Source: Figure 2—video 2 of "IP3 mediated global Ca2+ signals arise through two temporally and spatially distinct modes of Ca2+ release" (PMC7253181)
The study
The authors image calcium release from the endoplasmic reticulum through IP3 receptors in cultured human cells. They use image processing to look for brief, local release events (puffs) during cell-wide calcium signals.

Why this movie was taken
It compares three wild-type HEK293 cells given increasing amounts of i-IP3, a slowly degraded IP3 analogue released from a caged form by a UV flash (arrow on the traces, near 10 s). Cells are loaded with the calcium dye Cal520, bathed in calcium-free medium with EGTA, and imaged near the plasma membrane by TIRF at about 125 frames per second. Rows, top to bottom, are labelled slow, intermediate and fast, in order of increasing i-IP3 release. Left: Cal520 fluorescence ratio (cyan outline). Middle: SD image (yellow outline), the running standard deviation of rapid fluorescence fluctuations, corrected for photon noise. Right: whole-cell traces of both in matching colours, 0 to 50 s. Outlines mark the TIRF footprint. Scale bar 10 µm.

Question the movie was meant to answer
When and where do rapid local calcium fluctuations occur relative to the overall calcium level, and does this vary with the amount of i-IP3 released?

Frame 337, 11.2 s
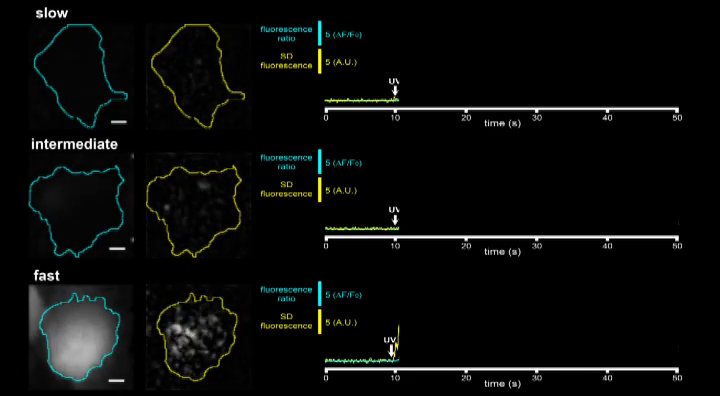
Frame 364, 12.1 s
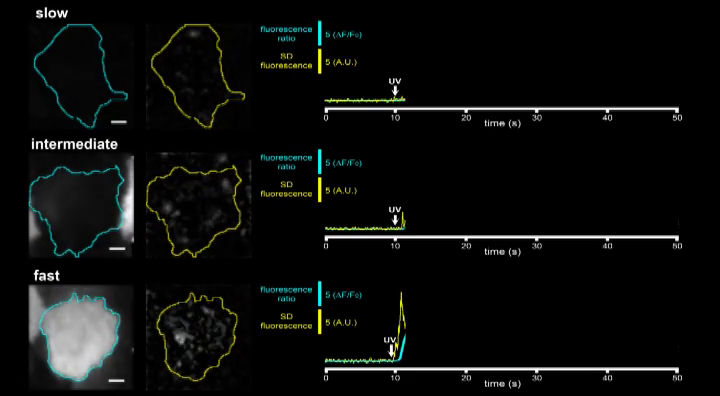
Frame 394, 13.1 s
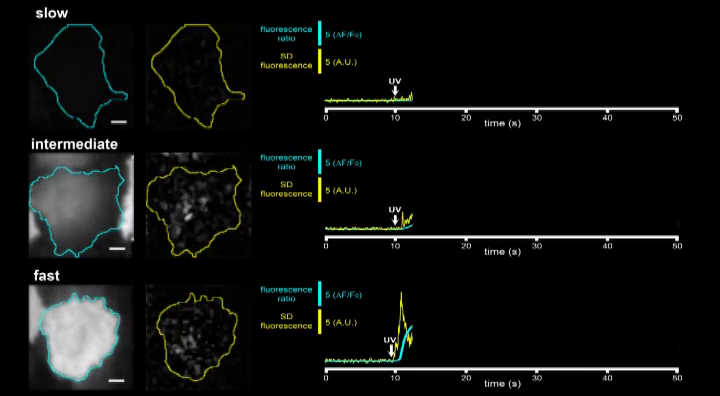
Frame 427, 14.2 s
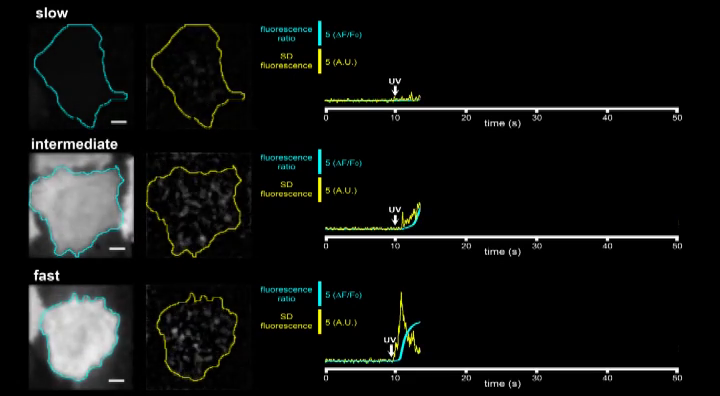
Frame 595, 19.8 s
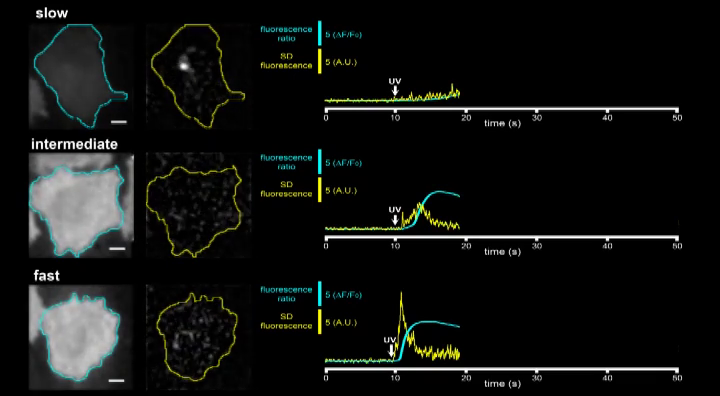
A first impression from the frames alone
Local fluctuations collapse while bulk calcium is still rising, and at different stages of the rise. Seen: fast-cell SD peaks when the Cal520 ratio is about a fifth of the way up. Intermediate-cell SD peaks near half-way. Both then fall steeply while the ratio keeps climbing for seconds. Dye saturation is a poor sole cause because the fall starts well below the ratio maximum. Inference: a smoother, non-punctate IP3-receptor release carries the late rise. Because the turning point comes at two different cytosolic levels, cytosolic calcium alone may not set it. Cumulative release or ER content could.

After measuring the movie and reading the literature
Calcium puffs fade before cell calcium peaks
In this movie's faster two cells, signals from brief local calcium release fade while overall calcium is still rising; this is the source paper's own main result, and its pooled data do not support the extra claim that the turning point differs with dose.

When IP3 opens its receptors, calcium leaves the ER partly as brief local puffs. The question is whether puffs build the whole cell-wide signal. The reader saw puff activity, shown as SD, fall while total calcium still climbed, and at different stages of the rise in two cells.

The observation holds for 2 of 3 cells here. In the fast cell SD peaks at 17% of the rise, in the intermediate cell at 44%; the ratio climbs another 3.6 and 2.7 s. The slow cell keeps a plateau. Three of three store-replete global responses in other movies collapse early, while single ionomycin and depleted-store cells rise without a flurry.

The test that could refute it came out partly against it. Simulated constant puffs, through a compressing dye and the published noise correction, left only 14-19% of SD at the ratio maximum, about what the cells show. Sensitivity falls long before the maximum, so the reader's argument against saturation is weak. What this artefact cannot do is give different SD at the same ratio, yet SD is lower in decay than in rise in 5 of 5 cells with usable overlap. Puff activity therefore did decline, though this does not say exactly when. The paper's low-affinity dye and EGTA cells support a decline within the rise. Not all puffs stop: one is marked at the ratio maximum in what looks like this fast cell.

The dose argument fails. Quadrants of the intermediate cell alone turn at ratios from 1.3 to 4.8 as the rise crosses the cell. Pooled over 9, 13 and 11 cells, the three speed groups superimpose with a maximum near ratio 2, and again in 2 mM calcium. The conclusion that cytosolic calcium is not the trigger stands for the authors' reasons: EGTA shifts the turning point to about 0.4, prior calcium jumps do not suppress puffs, and partial store depletion removes puffs but spares the global signal. ER calcium at the turning point was not measured in this movie, so that cause is inferred.

All of this is in the source paper: abstract, the SD-ratio plot for this intermediate cell, light-sheet records, flux estimates and the saturation discussion. Searches found nothing closer. The finding is true and already published. Only the size of the dye effect on SD merits a note, at about 30% likelihood.

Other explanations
(1) Dye compression plus linear noise subtraction with constant puffs. For: the simulation matches the size of the fall; without dye compression SD keeps 74-96%. Against: it predicts equal SD at equal ratio, but decay is lower in 5 of 5 cells; it predicts SD highest at the foot; fluo8L and EGTA data. The decay comparison cannot date the decline to the rise. Sole cause about 10%; substantial contributor about 60%.
(2) Inhibition by bulk cytosolic calcium. For: one common curve in Fig 3C. Against: EGTA shift, caged-calcium jumps. About 10%.
(3) SD tracks the fast upstroke. For: SD peak and steepest rise nearly coincide in the intermediate cell (13.28, 13.14 s). Against: puff-free simulated rises give no positive SD (-1.5 to -4.1); ionomycin and depleted cells flat, though slower; spatial SD agrees. About 5%.
(4) Turning point set by dose. For: 17% vs 44% in two cells. Against: Fig 3C and Fig 3 suppl 3I. About 10%.

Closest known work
PMC7253181 (source, opened): same observation, same inference of diffuse release, ER content as cause, most of the suggested checks. Differs: one common SD-ratio curve across doses. PMC8302619 (passages opened): cites the source as evidence that global signals may not be built wholly from puffs; concerns KRAP licensing. PMC9971896 (passages opened): termination of single puffs by IP3 dissociation, another time scale; calls luminal evidence conflicting. PMC8578705 (abstract only, not opened): quantal release with receptor closing. Left as new: only the size estimate for dye compression in the SD measure, from my rough simulation; the saturation issue itself is discussed by the authors.

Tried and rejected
Failed or faulty runs: checks (masks), fast-trace rows of 17 and 25 (axis labels; replaced by 33), other-movie rows of 25 (replaced by 40). Display saturation rejected (17). Dose-specific turning point rejected by pooled figures and quadrant scatter (10, 25, 31). Constant-puff artefact: NOT rejected from the size of the rising-phase fall; rejected only as sole cause, by rise-decay comparison and the paper's controls. Simulation limits: assumed F0 600, maximum ratio 18.9, puff size and rate; puff-free runs carry a negative bias of -1.5 to -4.1, which deepens the simulated fall. Against my reading also: slow cell rise-decay gap only 1.3 fold at ratio 4-5; depleted and replete cells drift to negative SD late, hinting at imperfect noise correction. Four searches (28, 29, 35, 39) found no closer paper.

